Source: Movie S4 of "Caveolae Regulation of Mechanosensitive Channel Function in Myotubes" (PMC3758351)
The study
The authors manipulate caveolae, small membrane invaginations scaffolded in muscle by the protein caveolin-3, in myotubes grown from C57-BL10 mouse myocytes, and test for effects on mechanosensitive channel currents and membrane mechanics.

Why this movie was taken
It tests A-CSD3, a peptide joining the antennapedia membrane-translocation domain to the caveolin-3 scaffolding domain, made to interfere acutely with caveolin-3 interactions. Cultures were loaded with Fluo4-AM, a calcium indicator that is brighter when intracellular calcium rises, and kept at 37°C. A-CSD3 (17 µM) was added at 12–15 min, around frame 4; earlier frames are before treatment. Left: DIC (transmitted light). Right: Fluo4 fluorescence of the same field, in grey. The cultures also contain fibroblasts and myocytes. The caption gives images every 3–4 min and 117 min in total, which do not fit 50 frames exactly, so the interval is uncertain. No clock or scale bar is visible in the frames seen.

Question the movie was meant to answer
Do intracellular calcium or the appearance of the cells change after the peptide is added, and if so when, how, and in which cells?

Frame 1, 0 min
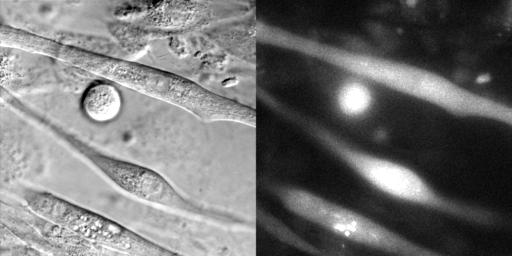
Muscle cells in this culture are at different stages of differentiation: thin spindle-shaped cells, probably myocytes or slender young myotubes, lie alongside a long myotube spanning the field, formed by myocyte fusion. Flatter, granular cells near the myotube are probably fibroblasts. Muscle cells normally hold cytosolic calcium near 100 nM by pumping it into the sarcoplasmic reticulum and out across the sarcolemma. Caveolae, scaffolded by caveolin-3, fold spare membrane into that sarcolemma and help organise channels and signalling proteins. A-CSD3 should enter cells and compete for caveolin-3's partners, so the experiment asks whether losing those interactions lets calcium in or damages the membrane.

Before peptide, the muscle cells look intact: they are stretched out and smooth-edged, without blebs, and their even Fluo4 signal shows that they retain dye. The spindle cell's thick middle and a rounded, loosely attached or possibly dying cell are brightest, but Fluo4 brightness also follows cell thickness and dye loading, so this does not prove higher calcium. Both are near saturation, which could hide further rises. The lower elongated cell contains vesicles, and bright puncta among them probably mark dye trapped in organelles. The presumed fibroblasts are dim. Each cell is therefore best judged against its own baseline.

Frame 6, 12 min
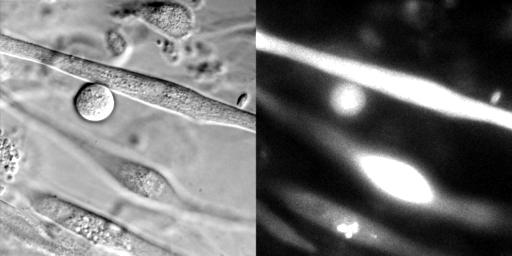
The long myotube and the spindle cell have undergone a large, abrupt rise in cytosolic calcium: both held near baseline, then saturated Fluo4 within one frame. By frame count, this comes one or two frames after A-CSD3 was added. A slender cell at the lower field edge brightens by roughly half in the same step, so it may share the rise. The rounded cell and the vesicle-filled cell barely changed, so the jump is not a change in illumination or gain. Calcium could be entering through the sarcolemma or leaving the sarcoplasmic reticulum; total Fluo4 cannot separate these, and saturation hides the peak. Both saturated cells keep their dye and show no blebs, which argues against gross membrane rupture. The myotube has become slightly slimmer and straighter, perhaps through contraction or loosening adhesion.

The presumed fibroblasts are a poorer guide to the peptide. Above the myotube, their sheet was already pulling in by 2–5 min, before A-CSD3, and one was a small rounding body around the time of addition. Some other stress, such as handling or weak attachment, probably started this, although the peptide may have hastened it. One at the field's edge became coarsely granular only in the first frame after addition, so that change could be a response. They load too little dye to exclude a calcium rise.

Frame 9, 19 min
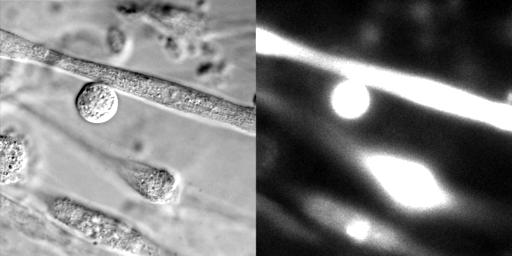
Calcium overload is now spreading to cells that were spared at first, and the muscle cells show no recovery. The rounded cell brightens steadily until Fluo4 saturates, while its interior turns coarsely granular. It was therefore not already a leaky dead cell; its membrane still holds dye. The long myotube and spindle cell remain saturated, so calcium entry or release is probably outpacing their pumps, although saturation could hide a partial decline.

The spindle cell pulls its cytoplasm into a blunt, rounded body, its forward process fades, and a clear rim, possibly a bleb, appears at the retracted end. Sustained calcium can drive actomyosin contraction and activate calpains; in other cells calpain cuts talin, which links integrins to actin (PMC3319578). The peptide could also weaken adhesion directly. The vesicle-filled cell shortens and becomes coarser with only modest cytosolic brightening; its puncta blur into one spot, perhaps as it thickens out of focus.

The small presumed fibroblast above the myotube stays a compact, rounded body. Its larger neighbour loses its crisp outline, but nearby debris blurs too, so this is probably a focus shift and neither cell shows clear lysis. The myotube stays attached and retains dye.

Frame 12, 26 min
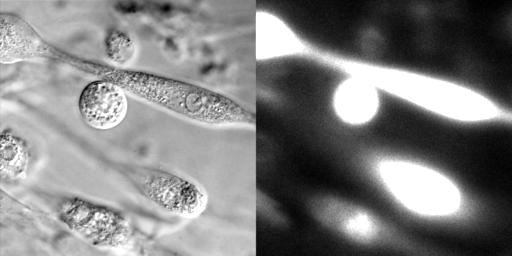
The myotube is now losing its cylindrical shape while calcium stays high. Its cytoplasm gathers into swellings joined by a thin neck beside the rounded cell. The swelling near the field's edge enlarges abruptly in the last step, while the other grows gradually around a nucleus that has become rounder and clearer. Calcium-driven contraction or calpain cutting of the cytoskeleton and adhesions could do this; once the cortex weakens, membrane tension can also pinch a tube into beads. The myotube is therefore no longer holding its shape, as it was at 19 min.

The rounded cell steadily widens by about 15%, suggesting osmotic swelling from ion entry, although flattening could contribute. The spindle cell's body becomes a smooth oval as dye fades from its processes, and the vesicle-filled cell compacts with little further brightening. Saturated Fluo4 hides whether calcium is still rising, but dye retention shows these muscle cells have not lysed.

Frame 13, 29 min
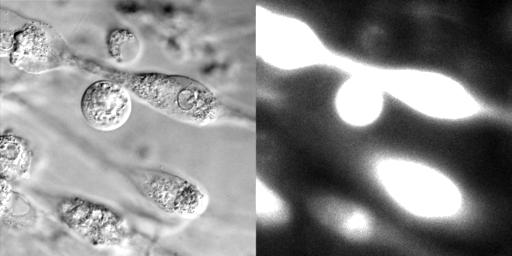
The myotube's granular cytoplasm is now separating from its surface membrane, a step beyond the earlier beading. In the swelling at the field's edge, organelles and granules clump inside a clear rim. The other swelling becomes shorter and broader, with a thin, smooth bulge of membrane over a rounder, clearer nucleus. These look like blebs: calcium-activated calpains may be cutting the links between membrane and cortex while contraction or osmotic swelling pushes fluid outward. Fluo4 still fills both swellings, so the membrane has not lysed.

The slender cell at the lower field edge goes from dim to saturated Fluo4 in one step as a granular, blebbed body appears there. Calcium overload has probably recruited another cell, although its retraction into view could contribute. The small cell above the myotube packs its granules to one side of a clear bleb, so its membrane can still hold fluid after the earlier retraction. The dye-filled round cell widens by about another 5%, consistent with continued swelling, while the spindle and vesicle-filled cells change little.

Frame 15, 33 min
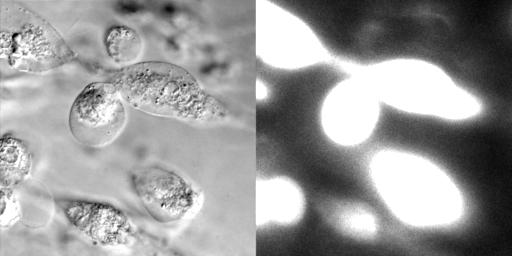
Blebbing now becomes the main way cells fail, probably because the membrane no longer has a cortex able to hold it against internal pressure. The round cell changes most abruptly: within one step its granules pack against the side nearest the myotube and a large clear bleb pushes out opposite, then keeps growing. The lower-edge cell balloons in the same way. Both blebs fill with Fluo4, so they hold calcium-rich cytosol without organelles, and their membranes are still sealed to dye. They enlarge without retracting, unlike normal blebs, in which actomyosin reassembles and pulls the membrane back. Water following ion entry probably inflates them, and their weak DIC contrast suggests dilute contents.

The myotube's membrane lifts further from its granules, while its neck thins and dims, so the two swellings may be separating. The spindle cell changes later, losing its remaining tail and broadening in the last step. The vesicle-filled cell shows only modest Fluo4 brightening and no large bleb, so the cells still differ in susceptibility.

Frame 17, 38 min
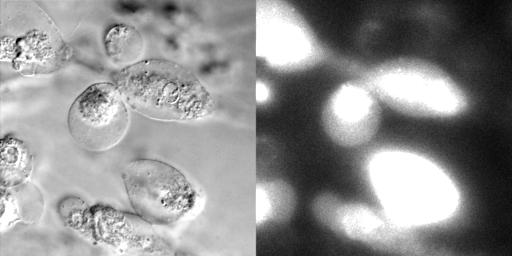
The swollen cells now begin to lose cytosolic Fluo4, probably because their stretched membranes have become leaky to the dye. The lower-edge cell's bleb dims first, then the round cell's bleb and the near myotube swelling drop out of saturation in the last step. The round bleb barely grows, so dilution alone cannot explain its dimming. Restored calcium pumping could also dim Fluo4, but seems unlikely while blebbing continues. The intact outlines suggest pores or small tears rather than bursting. Granular regions stay bright, perhaps from dye trapped in organelles or simply thicker cytoplasm.

The spindle cell lags: its granules pack to one end as a clear bleb opens, yet it stays saturated, which also argues against a general loss of illumination. The vesicle-filled cell now joins in, pushing out a rounded bleb by 36 min as Fluo4 brightens through more of its cytoplasm; its earlier resistance was only a delay. The myotube's tapered end retracts and its neck dims further.

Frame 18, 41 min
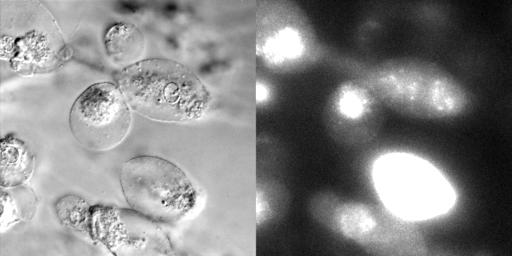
Membrane failure is now draining free Fluo4 from most of the blebbed cells. The near myotube swelling falls from mostly saturated to a faint haze with bright puncta, and the round cell's bleb goes almost dark around its still-bright granular core. Both outlines stay smooth and swollen, so pores or small tears that pass the dye fit better than bursting. Once the membrane leaks, calcium from the medium should keep cytosolic levels high, so the dimming probably reports lost dye rather than recovery. The remaining puncta and cores are probably dye held in organelles such as mitochondria or sarcoplasmic reticulum.

The far myotube swelling also loses its peripheral signal, either through its own leak or through cytoplasm still shared across the neck. The vesicle-filled cell lifts a broad new bleb, faintly filled with dye, as its body dims slightly, so it may be starting to leak or dilute. The spindle cell rounds further around its clear bleb but stays saturated, so its membrane still retains dye.

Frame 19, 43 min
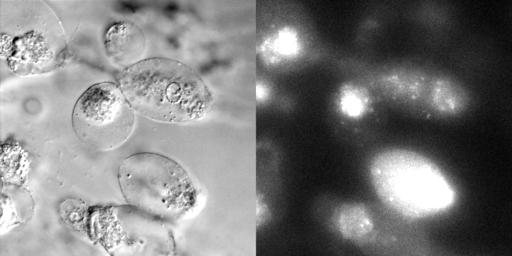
The spindle cell, the last muscle cell still fully saturated, is now probably starting to leak Fluo4. Its clear bleb drops below saturation while the granule-packed end stays bright. Its smooth outline barely enlarges, so small membrane lesions fit better than dilution or bursting, though saturation may have hidden an earlier decline. Puncta emerging in the bleb are probably dye-loaded organelles previously swamped by cytosolic signal. Its delay suggests that cells follow a similar path at different speeds.

Cells that leaked earlier drain further: the near myotube swelling's haze thins around its puncta, the round cell's bleb becomes nearly dark, and the vesicle-filled cell loses signal from its body and bleb. The far myotube swelling loses most of its remaining diffuse dye, but its granular core stays bright, arguing against uniform bleaching. A cell at the side edge loses its smooth rim and becomes a ragged granular mass, so its membrane may have ruptured or detached. Below the far swelling, a small, faintly Fluo4-filled sphere appears beside another dye-bright cell that lies mostly outside the field, probably as that cell's new bleb.

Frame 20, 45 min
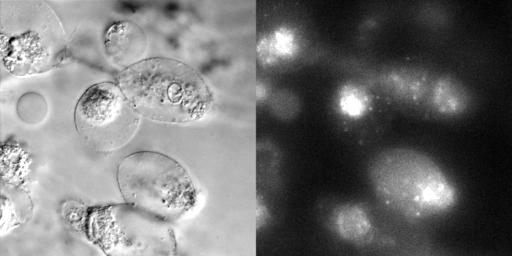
The spindle cell now loses much of its free Fluo4 in one step, confirming the leak suspected at 43 min. Its bleb falls from near saturation to an even, moderate haze, revealing a bright granular core and a few puncta. Its smooth outline barely changes, so dilution by swelling cannot explain the drop. The dye is probably escaping through small membrane lesions, while organelles or dense cytoplasm in the core retain some. Calcium removal could also dim Fluo4, but recovery seems unlikely in a cell that remains blebbed. The round cell's core stays saturated, which argues against a general loss of illumination.

The smooth sphere below the far myotube swelling becomes sharp and much larger, with even, faint Fluo4 and no visible organelles. It adjoins a dye-bright cell mostly outside the field, which had saturated by about 36 min and is now dimming too. The sphere is therefore probably that cell's bleb, inflating with dilute cytosol as the cell leaks, although part of the change may be focus. The small cell above the myotube packs its granules slightly more tightly against one side as its clear bleb widens. The near myotube swelling changes little, keeping its outline and dye-bright puncta.

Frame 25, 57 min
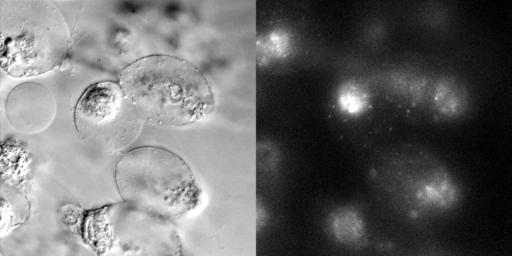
The spindle cell has now lost almost all its free Fluo4, mostly in the first two steps and then slowly, as expected when dye runs down its gradient through membrane lesions. Its outline holds while its granular core drops out of saturation, so organelles may be losing dye too, though bleaching could contribute. Puncta in its bleb change position between frames, suggesting organelles drifting in fluid no longer held by a cytoskeleton.

The small cell above the myotube fails differently: by 50 min its clear bleb vanishes within one step, leaving a ragged granular remnant, so its membrane probably burst.

The smooth sphere widens by about 60%, fast then slowing, while staying sharp, so it is swelling: roughly a fourfold volume increase if it is round. Its Fluo4 above background falls more than tenfold, too much for dilution alone, especially as the sphere also thickens. Dye must be escaping, yet larger solutes probably stay inside and draw in water. The same seems true of the near myotube swelling, which grows about 10% taller while its dye fades and its nuclear outline blurs. The far swelling also expands. No cell recovers.

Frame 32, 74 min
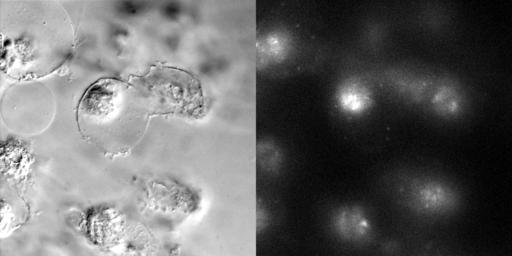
After about 12 minutes of slow dye loss, three neighbouring, swollen cells fail mechanically together. The near myotube swelling had grown about another tenth in height, so it was still inflating after its free dye had gone. Then, between 69 and 72 min, the spindle cell's bleb vanishes, leaving a ragged granular mass; the near swelling crumples to a smaller, wrinkled outline around its nucleus; and the vesicle-filled cell loses its large bleb. Their membranes probably tore, releasing the fluid that kept them inflated. Fluo4 falls little, because most free dye had already escaped, so small leaks clearly preceded collapse. Until then, trapped proteins too large for those lesions may have held water inside.

The spindle cell touched the vesicle-filled cell and, through the round cell's bleb, was linked to the myotube. One rupture may thus have pulled on the others, although a shared disturbance such as flow could also explain such synchrony. The round cell's bleb stays inflated, with tattered material left just where it had touched the spindle cell, perhaps torn membrane that stayed stuck. The far myotube swelling survives and keeps expanding. The isolated sphere widens by about 10%, so it still holds large solutes. Granular cores keep some Fluo4, likely in organelles or dense cytoplasm; this does not indicate viability.

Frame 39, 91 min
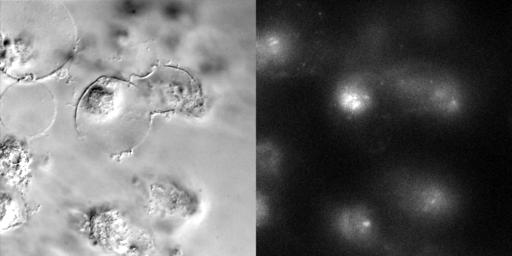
One more cell now fails alone, unlike the near-simultaneous collapse at 69–72 min. Between 84 and 86 min, within one step, the lower-edge cell's large clear bleb shrinks back to a tight rim around its granules and leaves a scrap of material outside, while the ragged cell above it shifts. Its membrane probably tore or detached. Fluo4 barely changes, as expected if the free dye had already escaped.

Other compartments stay inflated. The round cell's bleb keeps its size, although its lower rim is faint and the debris there gathers into a compact clump. The far myotube swelling still creeps outward, so its membrane must retain large solutes despite losing dye. The sphere pauses: its width hardly changes as it is displaced away from the growing far swelling, suggesting that it is close to osmotic balance. In the near myotube swelling, the nuclear outline blurs and the Fluo4 around it becomes more diffuse, probably as internal membranes break down, although focus drift could contribute. Granular cores persist with slowly fading Fluo4; no cell re-extends or recovers.

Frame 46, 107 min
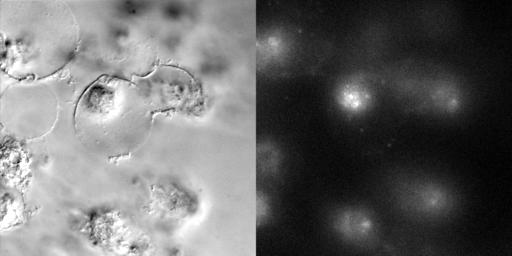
The cells are now mostly inert remains, with passive swelling and diffusion continuing and no sign of calcium recovery. The sphere resumes a slow widening of 5–7% after its pause. Its membrane probably still holds enough impermeant solute to draw in water, even though its dye left long ago. The round cell's bleb also stays inflated and spreads slightly, carrying the debris on its lower rim outward. That makes a large open tear there unlikely, although small lesions that passed Fluo4 earlier would still fit.

Inside this bleb, faint Fluo4 puncta appear at different positions from frame to frame, probably dye-loaded organelles or fragments diffusing in fluid without a cytoskeleton to hold them. The diffuse Fluo4 in the torn muscle cells fades a little further, through leakage or bleaching, while the round cell's granular core remains brightest. The ragged cell masses keep their shape and position, with no new rupture.

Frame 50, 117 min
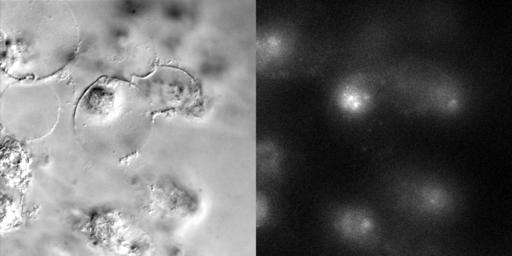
The cells end the movie as non-recovering remains, with almost only passive motion left. Debris on the lower rim of the round cell's inflated bleb slides along the curve toward the myotube swelling and tilts with it, mostly by 115 min, then stalls. The debris attached at the myotube junction stays put, so this is probably a patch drifting in fluid membrane that no cortex anchors, rather than the whole bleb rotating. By 112 min the lower-edge cell's last curved rim flattens in one step into a straight strand reaching its neighbour, so a little remaining pressure was probably lost there.

The sphere widens only about 3%. Fluo4 persists in the granular cores, while faint puncta still shift position, consistent with diffusing fragments.

Overall, calcium rose in muscle cells soon after peptide addition, followed by retraction, blebbing, dye leakage and rupture. Presumed fibroblasts also rounded and some burst, but the sheet above the myotube had begun retracting before the peptide. Without a control peptide here, this cannot show that caveolin-3 disruption was the cause.

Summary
Muscle cells keep cytosolic calcium low with pumps and a sealed sarcolemma, whose caveolae are scaffolded by caveolin-3. Before peptide, the myotube and spindle cell were extended, smooth and steadily Fluo4-loaded, although presumed fibroblasts above the myotube were already retracting. By 12 min, one or two frames after A-CSD3, both muscle cells saturated Fluo4. By 19 min the rounded cell had followed and the spindle cell was retracting. The myotube beaded by 26 min. From 29–33 min, membrane lifted off granular cytoplasm as large, organelle-poor blebs that never retracted, probably because calcium damaged the cortex while water followed ions inward. Free dye drained from most blebbed cells at 38–43 min and from the spindle cell at 43–57 min, while outlines stayed swollen or kept growing, so the membranes probably leaked before tearing. Three neighbouring cells collapsed at 69–72 min and the lower-edge cell's bleb failed at 84–86 min. The round cell's bleb, the far myotube swelling and a sphere stayed inflated to the end. No cell recovered.

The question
Yes: both calcium and appearance change soon after addition. Fluo4 jumps in the myotube and spindle cell by 12 min, in the rounded cell by 19 min and in the lower-edge cell by 29 min. The vesicle-filled cell responds weakly and late, blebbing by 36 min. Retraction of the presumed fibroblasts above the myotube began by 2–5 min, before peptide, so it cannot be counted as a response; their dim dye leaves their calcium unresolved. The 0, 29, 41 and 74 min frames show baseline, overload with early blebbing, dye loss and collapse. In the paper's companion movie with 5 mM MβCD, a Fluo4-loaded myotube keeps its shape and shows no comparable jump, so dye loading and imaging alone are unlikely causes; presumed fibroblasts retract early there too. The movie clearly shows that there is a response, but only partly explains it. Saturation hides peak calcium, later dimming mostly reflects dye loss, and no control peptide ties the response to caveolin-3. Exact times depend on the uncertain frame interval.

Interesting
1. The spindle cell lost most free dye by 57 min but burst only at 69–72 min, and the near myotube swelling kept growing in between. Their lesions may pass small molecules yet trap proteins that keep them inflated. Moderately sure. Test: add propidium iodide and dextrans of graded size, measure released enzyme, and include a large osmolyte such as PEG to see whether it prevents bursting.

2. Granules packed to one pole as clear blebs grew without retracting, and a sphere, probably a bleb of a cell mostly outside the field, gained roughly fourfold volume from 45 to 57 min while its Fluo4 fell more than tenfold. This suggests cortex failure, then osmotic swelling of a membrane already leaky to dye. Fairly sure of the swelling, less of its cause. Test: image labelled actin and ezrin, inhibit calpain, remove external calcium or change osmolarity.

3. The myotube and spindle cell responded within a frame or two, while the rounded cell and especially the vesicle-filled cell lagged. Uptake of peptide, calcium handling or caveolin content may set the delay. Tentative, because cell types were unmarked. The presumed fibroblasts may respond too, perhaps through caveolin-1, but their early retraction hides it. Test: use scrambled and antennapedia-only peptides, caveolin-null cells, fluorescent peptide, cell-type markers and a longer pre-treatment baseline.

